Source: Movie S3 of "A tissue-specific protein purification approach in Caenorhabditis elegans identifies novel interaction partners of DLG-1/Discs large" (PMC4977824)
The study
The authors purify tagged proteins from chosen tissues of C. elegans and identify what comes with them by mass spectrometry. They then follow up some candidates, including MAPH-1.1 (F32A7.5), a previously uncharacterised protein. They used CRISPR/Cas9 to put GFP at the N-terminus of MAPH-1.1 in its own gene, so it is made from its normal locus.

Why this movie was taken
It is one of a set of live recordings of GFP::MAPH-1.1 in different body regions. This one shows the head region, including the nerve ring, whose position is not marked. The single grey channel is GFP::MAPH-1.1 fluorescence, imaged live by spinning disc confocal microscopy. There is one panel; the black corners are outside the image. The printed clock runs from 00:00 to 02:00 over 121 frames, which fits minutes:seconds at one frame per second. No treatment is mentioned. The worm's stage is not stated for this movie, and there is no scale bar.

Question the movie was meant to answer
Where is GFP::MAPH-1.1 in the living head, what does its pattern look like, and does that pattern change over time?

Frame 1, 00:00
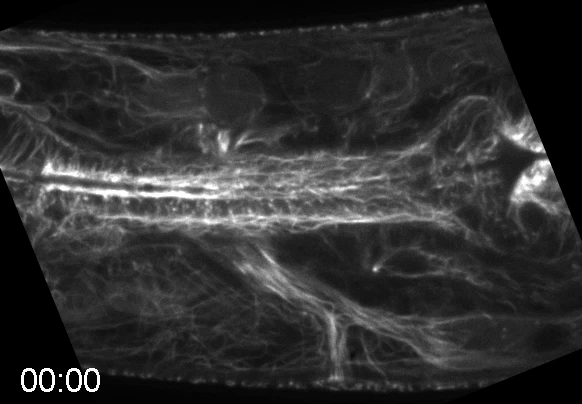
This is the head of a living worm, where the pharynx, a muscular feeding tube, runs through neurons, muscle and epidermis. Pharyngeal muscle, marginal and nerve cells line or surround its lumen, and the nerve ring encircles the narrow isthmus and sends processes into the ventral nerve cord. Microtubules support these cells and serve as transport tracks. MAPH-1.1 is related to the MAP1 family of microtubule-associated proteins, so GFP at its own locus should report where the endogenous protein sits and whether it stays put or moves from second to second.

At the start, GFP::MAPH-1.1 is strongly filamentous in many tissues, which fits microtubule binding, although no tubulin marker is shown. The isthmus and the lining of the wide lumen behind it are richest, with dense lengthwise isthmus fibres flanking the dark lumen. Fibres fan out in the bulbs at either end, and the one with the wide lumen is probably the terminal bulb. A bundle slanting away below the isthmus is probably nerve-ring axons heading to the ventral cord, and its branch to the body wall may be the excretory pore or duct, the outer two of three tubular cells joined end to end (PMC5931541). Rows of puncta along both body edges could be circumferential epidermal microtubule bundles, known from tubulin labelling (PMC4608005), cut end-on. Rounded cells above the isthmus, probably neuronal cell bodies, carry only weak, diffuse protein. One frame cannot show whether any of this moves.

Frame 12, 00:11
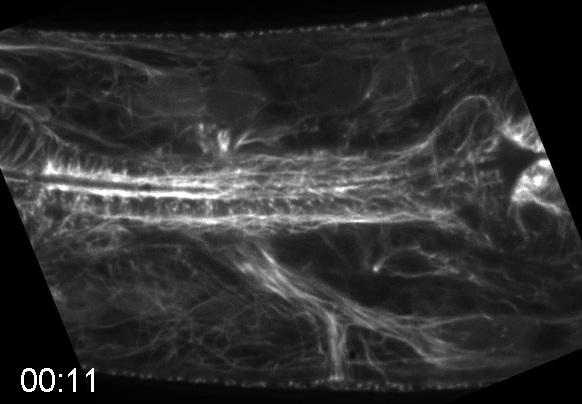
The GFP::MAPH-1.1 scaffold holds steady over these eleven seconds. The lengthwise isthmus fibres, the slanting bundle and its branch to the body wall, and the puncta along the body edges all keep their places, with no protein clusters clearly travelling along them. This fits protein sitting on a stable microtubule array, although individual molecules could still exchange unseen. The pharyngeal lumen also keeps its shape, so no pumping is visible, though contractions lasting a fraction of a second could fall between samples.

The change is in the finer mesh. In the tissue below the front of the isthmus, thin filaments change course within seconds, and between the centre of that mesh and the branch one bends into a small ring that is clear from about six seconds and stays. Beside the front of the isthmus, a hazy tangle resolves over the same time into a hollow loop, probably fibres around a cell body. Because the bundles next to this mesh hardly alter, local bending or turnover of microtubules is a better explanation than movement of the whole head. Slight slippage through the thin optical section may still sharpen the loop and the fibre arching around the terminal bulb.

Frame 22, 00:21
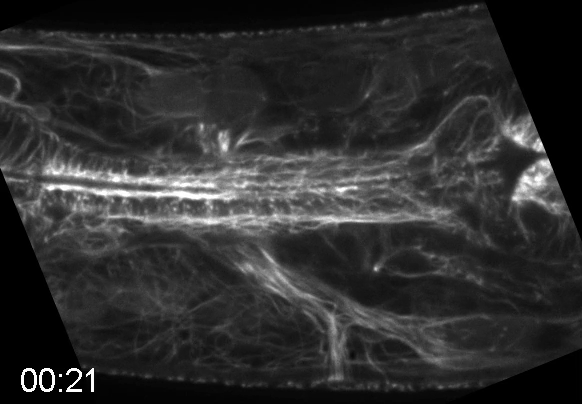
The GFP::MAPH-1.1 array behaves in two ways: thick bundles stay put while the fine mesh around them keeps rearranging. The isthmus fibres, the slanting bundle and its branch hold their places and brightness, so MAPH-1.1 is probably sitting on long-lived, bundled microtubules in pharyngeal cells and axons.

In the tissue beneath the front of the isthmus, thin filaments meet at a hub. Over ten seconds the filaments around it gradually change course and crossing points, and the hub loosens into a small network, while the small ring behind it wavers but persists. Because the slanting bundle right beside this mesh scarcely shifts, movement of the whole head is a weak explanation. Single microtubules growing, shrinking or bending, with MAPH-1.1 on them, are more plausible; in the worm's epidermis growing ends advance at about 0.26 micrometres per second (PMC7043892), fast enough for this. Local slippage through the optical section remains possible, and may also explain the straightening of the fibre leading to the arch around the terminal bulb. The lumen again shows no pumping.

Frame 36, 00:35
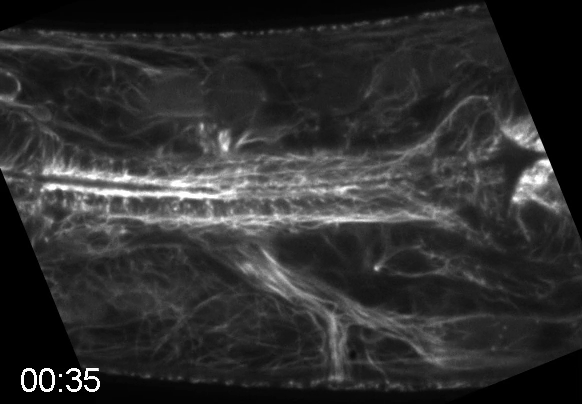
The GFP::MAPH-1.1 network keeps its two-part behaviour, with fixed bundles and a restless mesh. The isthmus fibres, slanting bundle and branch hold their places for another 14 seconds, with no clear sign of clusters travelling along them, so the axonal and pharyngeal pools still look anchored.

Below the front of the isthmus, the hub stays loose at first, then filaments converge on nearly the same place again by about 00:32 to 00:35. Filaments beside it re-cross within a few seconds, a long oblique one becomes more arched, and the outline of the hazy oval next to it, perhaps a cell body or nucleus, sharpens without becoming brighter. The return of the hub shows that its loosening was not lasting disassembly; microtubules bending or turning over around a common site would do this, though no growing tip can be followed here.

Elsewhere a rounded cell above the isthmus gains a crisper outline and the fibre rising to the terminal-bulb arch forms a cleaner curve. These slower changes could come from slight focal movement.

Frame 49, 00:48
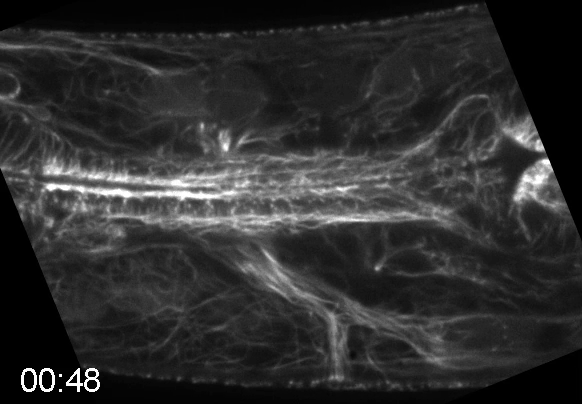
The GFP::MAPH-1.1 scaffold stays anchored while its fine arrays change one tissue at a time, which points to local remodelling more than to movement of the whole head through the optical section. The isthmus fibres, slanting bundle and branch keep their places, and no protein clusters can be followed along them.

Beneath the front of the isthmus, thin filaments still meet at the hub beside the hazy oval, and the arched filament behind it keeps bending. The diffuse signal in the oval and in the rounded cells above the isthmus holds steady, so these cells are not leaving focus.

The loop beside the isthmus changes fastest. A spot at its rear end brightens by about half, peaks near 00:37 and is back to its earlier level by about 00:40, when a small ring around a second dark gap stands out beside it. The rear end then brightens again and the loop fills into a denser mesh. This could be a curved bundle passing briefly through focus, or microtubules bending or growing around the presumed cell body. The lumen again shows no pumping.

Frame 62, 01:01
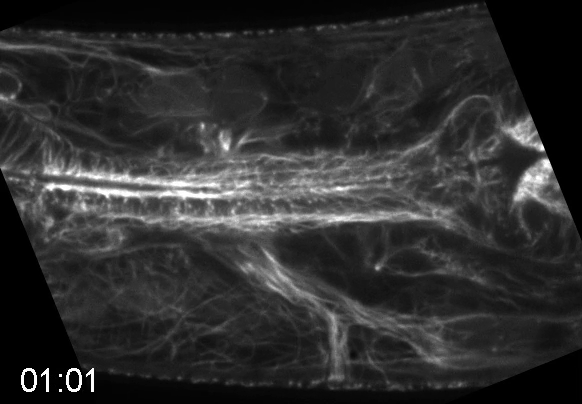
The stable GFP::MAPH-1.1 scaffold has now lasted a full minute, while the fine arrays around it keep changing, often reversibly. The isthmus fibres, slanting bundle and branch keep their places and show no obvious loss of signal, so MAPH-1.1 is probably held on long-lived microtubule bundles. The pharyngeal lumen still shows no pumping.

In the mesh just ahead of the branch, single filaments can now be seen to bend. One curves into a J between about 00:49 and 00:51, then relaxes within three seconds into a smooth arc that holds for the rest of the interval. A microtubule, or a thin bundle of them, is probably being pushed and released by growth, motors or neighbouring fibres; slippage through focus would not easily turn one shape into the other.

The hub keeps roughly its position while its connecting filaments change course from sample to sample. It may be a lasting anchoring or crossing point, but no growing tip can be followed. The loop beside the isthmus loses its dense filling and reopens around a dark centre within about six seconds, then its rear rim thickens, so the filling was temporary. The terminal-bulb arch becomes rounder, perhaps through slight tissue movement.

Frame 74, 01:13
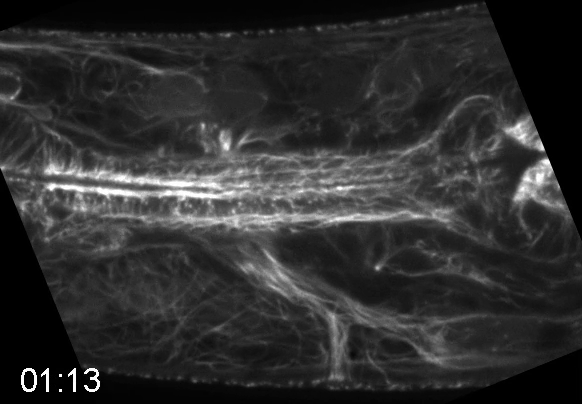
The GFP::MAPH-1.1 array stays anchored in the pharynx and axons, while the mesh below keeps remodelling. In the isthmus, short radial strands between lumen and outer surface keep their spacing. They probably run alongside the radial contractile filaments of pharyngeal muscle, so their steadiness fits a muscle at rest. The lining below the lumen changes slightly, since a narrow stretch loses about a quarter of its signal and becomes a gap while the lumen keeps its width. That could be a fibre leaving the optical section or a local loss of microtubules.

The hub beneath the isthmus becomes more star-like over the first four to eight seconds, with filaments converging on it, then spreads into thinner strands, and filaments begin to meet at a second point a short way along the lower edge of the oval. The hub has now gathered and loosened more than once, so it may simply be a crossing of filaments at different depths; growth and shrinkage around a true organising site remains possible. The loop beside the isthmus again loses its clear dark centre and turns hazy, while filaments sharpen around rounded cells above and the terminal-bulb arch flattens, changes that slight tissue movement could also produce.

By contrast, a bright point behind the slanting bundle, where filaments diverge around a spindle-shaped outline, holds its place, perhaps marking the neck of a cell.

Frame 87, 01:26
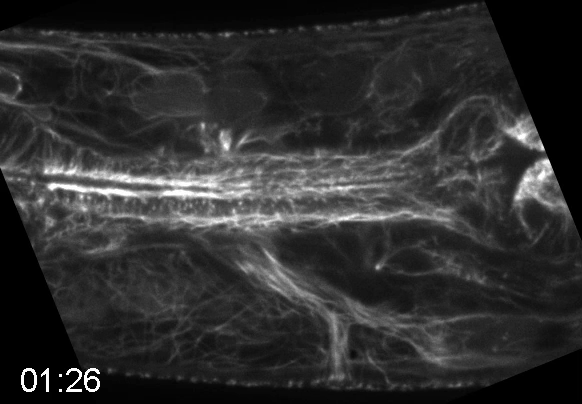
The GFP::MAPH-1.1 scaffold remains anchored, while the mesh ahead of the branch goes through its fastest rearrangement so far. The long arc there gives way, within about four seconds from 01:16, to a ladder of straight crossing filaments, which then thins out. Since the slanting bundle and branch alongside barely change, filaments are probably bending, sliding or turning over locally.

Along the lower side of the isthmus lumen, the narrow gap in the bright lining stays open, and the radial strands beneath look more dotted. Since the lining keeps its line and the lumen does not open, this is not pumping; a fibre tilting out of the optical section is likelier than wide loss of protein.

At the hub, short curled filaments appear around seven seconds along the lower edge of the hazy oval, then straighten or give way to crossing strands. That edge probably belongs to a cell body or nucleus wrapped in microtubules.

The hazy loop beside the isthmus condenses along its lower rear side into an oblique strand that persists, and its dark centre is faintly visible again by the end, so the strand is probably its rim. Above the isthmus, a rounded cell gains a fuller filamentous outline, consistent with cortical microtubules enclosing diffuse protein.

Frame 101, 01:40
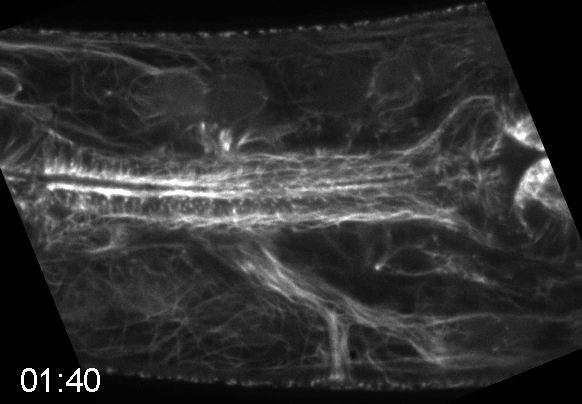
The fine GFP::MAPH-1.1 mesh beneath the isthmus goes through another round of gathering, while the axonal bundle, its branch and the lumen remain in place. For the first five to seven seconds, short curled filaments occupy the upper part of the hazy oval. They then thin out, and from about nine seconds straighter filaments converge on the oval's lower edge, forming a clear star by 01:40. This star is not at the original hub but a short way in front of it along the edge, and the original hub gathers filaments again at the same time. A row of meeting points along one edge fits several anchoring sites on a cell or nuclear surface, such as the non-centrosomal sites known in other differentiated C. elegans cells (PMC4608005), better than one organising centre. Without visible growing tips, this is not shown.

Ahead of the branch, a filament is thrown into a hairpin loop from about 01:33 to 01:39, so microtubules, or thin bundles of them, here are clearly flexible and under load. Beside the isthmus, the presumed cage shows a dark centre again within about three seconds, and its oblique strand remains as the thick rear rim. The end of the terminal-bulb arch bends down into a hook. No pumping is visible.

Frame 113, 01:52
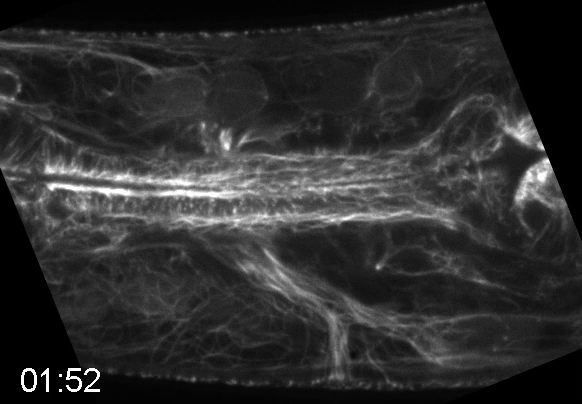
The GFP::MAPH-1.1 mesh beneath the isthmus keeps its meeting points while the filaments reaching them keep changing. The hub and the newer star in front of it both hold their places. Between about 01:45 and 01:49 the filaments above the front of the oval's lower edge bow out into a small ring, and by 01:52 long strands again meet at the star. Microtubules bending or turning over around anchored sites would do this, though no growing tip can be followed. A small forked tuft also sharpens at the oval's upper edge by about eight seconds. Ahead of the branch, the hairpin has gone, and a humped filament and an upright one keep their general course as they shift sideways.

At the terminal-bulb arch, the hooked end curls further and closes into a small ring by 01:52. So smooth a change of one fibre looks more like bending than like tissue sliding through focus, although that cannot be ruled out. A ring of filaments is also clear among the rounded cells above the isthmus. The slanting bundle, its branch and the spindle-shaped outline behind it stay anchored, and the isthmus lumen shows no pumping.

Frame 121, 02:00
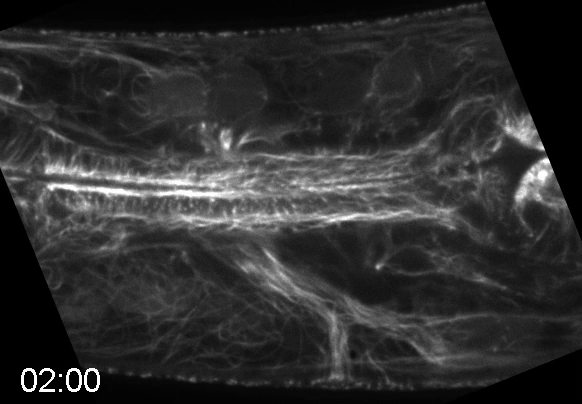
The GFP::MAPH-1.1 array ends as it began, with anchored bundles beside a changing mesh. In the hazy oval beneath the isthmus, filaments still converge on the lower edge at 01:56 to 01:57, then the star dims and spreads, though strands still meet at the front of that edge at 02:00. Just ahead of the branch, a second filament arm peels away from an upright one after 01:57 and opens into an inverted V by 02:00, as if two bundled microtubules were separating. Small curled filaments also stand out in the mesh between them and the oval. The forked tuft fades to a spot, while the ring at the end of the terminal-bulb arch dims but remains. Such local changes fit bending, unbundling or turnover of microtubules, with slow drift through focus adding a little.

Over the two minutes, the slanting bundle, its branch and the body-edge puncta keep their places, and so does the isthmus as a whole, although single fibres in its rear half slowly change course. No moving clusters can be traced and no pumping is visible. MAPH-1.1 thus behaves like a protein held along microtubules, some long-lived and some changing within seconds, rather than visible transported cargo, though individual molecules could still exchange.

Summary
Microtubules support the cells of the head and serve as transport tracks. GFP::MAPH-1.1 forms a filamentous pattern that fits microtubule binding, although tubulin is not marked. Throughout 00:00–02:00, strong signal lies in lengthwise fibres of the pharyngeal isthmus, in the terminal-bulb lining, in a slanting bundle that is probably nerve-ring axons running to the ventral cord, and in its branch to the body wall, perhaps the excretory pore or duct. These arrays and the body-edge puncta keep their places, so the protein is probably on long-lived bundles, although single fibres in the rear isthmus slowly change course. The pharynx shows no visible pumping.

The fine mesh beneath the front of the isthmus behaves differently. Its hub loosens by about 00:21, gathers again by 00:35, loosens after about 01:15 and is back by 01:36, while a second star forms in front of it by 01:40. Nearer the branch, single filaments bend into a J (00:49–00:51), a hairpin (01:33–01:39) and an inverted V (01:57–02:00). The loop beside the isthmus fills and reopens, and the terminal-bulb arch curls into a ring at its end by 01:52. Neighbouring bundles hardly change and these tissues do not change in step, so microtubules bending, sliding or turning over locally is the likeliest cause. Slow tissue drift through the optical section may add to it.

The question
The movie answers this largely. Location and pattern are clear from 00:00: GFP::MAPH-1.1 is filamentous in many head tissues, strongest in the isthmus, the terminal-bulb lining and the probable axon bundle, with puncta along the body edges and weak, diffuse signal in rounded cells. Assigning it to particular cells, or to the nerve ring itself, is tentative without markers.

Over time, the major bundles are stable (compare 00:00, 01:01 and 02:00), with no traceable travelling clusters. The mesh reshapes within seconds (00:35, 00:51, 01:36, 02:00). One optical plane cannot tell bending from growth and shrinkage, or fully exclude focal drift, and it cannot reveal exchange of single molecules. Such exchange is likely in at least one tissue: in this study's bleaching recording of the epidermis, the bleached area recovers from about 60% to 77% of its starting signal in 100 seconds.

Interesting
1. The hub beneath the isthmus gathers filaments repeatedly near one place (00:35, 00:48, 01:05, 01:40), and a second meeting point joins it along the same edge of the oval after about 01:12. These could be several non-centrosomal anchoring sites on a cell or nuclear surface, or overlaps of filaments at different depths. Confidence is low. Fast z-stacks with an EBP-2 marker for growing ends and a gamma-tubulin or PTRN-1 marker would test this.

2. Short radial strands cross the isthmus wall at fairly regular spacing. Microtubules may run alongside the muscle's radial contractile filaments and help keep its shape. The pattern is clear; its role is a guess. Labelling tubulin and actin together, then imaging pumping in *maph-1.1* mutants, would test it.

3. A bright tuft persists against the upper side of the isthmus, roughly opposite the start of the slanting bundle, while nearby rounded cells stay dim. It is the steadiest structure measured here. It could be the nerve ring cut across, with MAPH-1.1 enriched in axons over cell bodies, although muscle arms or glia are possible. Confidence is moderate to low. Pan-neuronal membrane and muscle markers would identify it, and a GFP-to-tubulin ratio would show whether enrichment exceeds microtubule density.

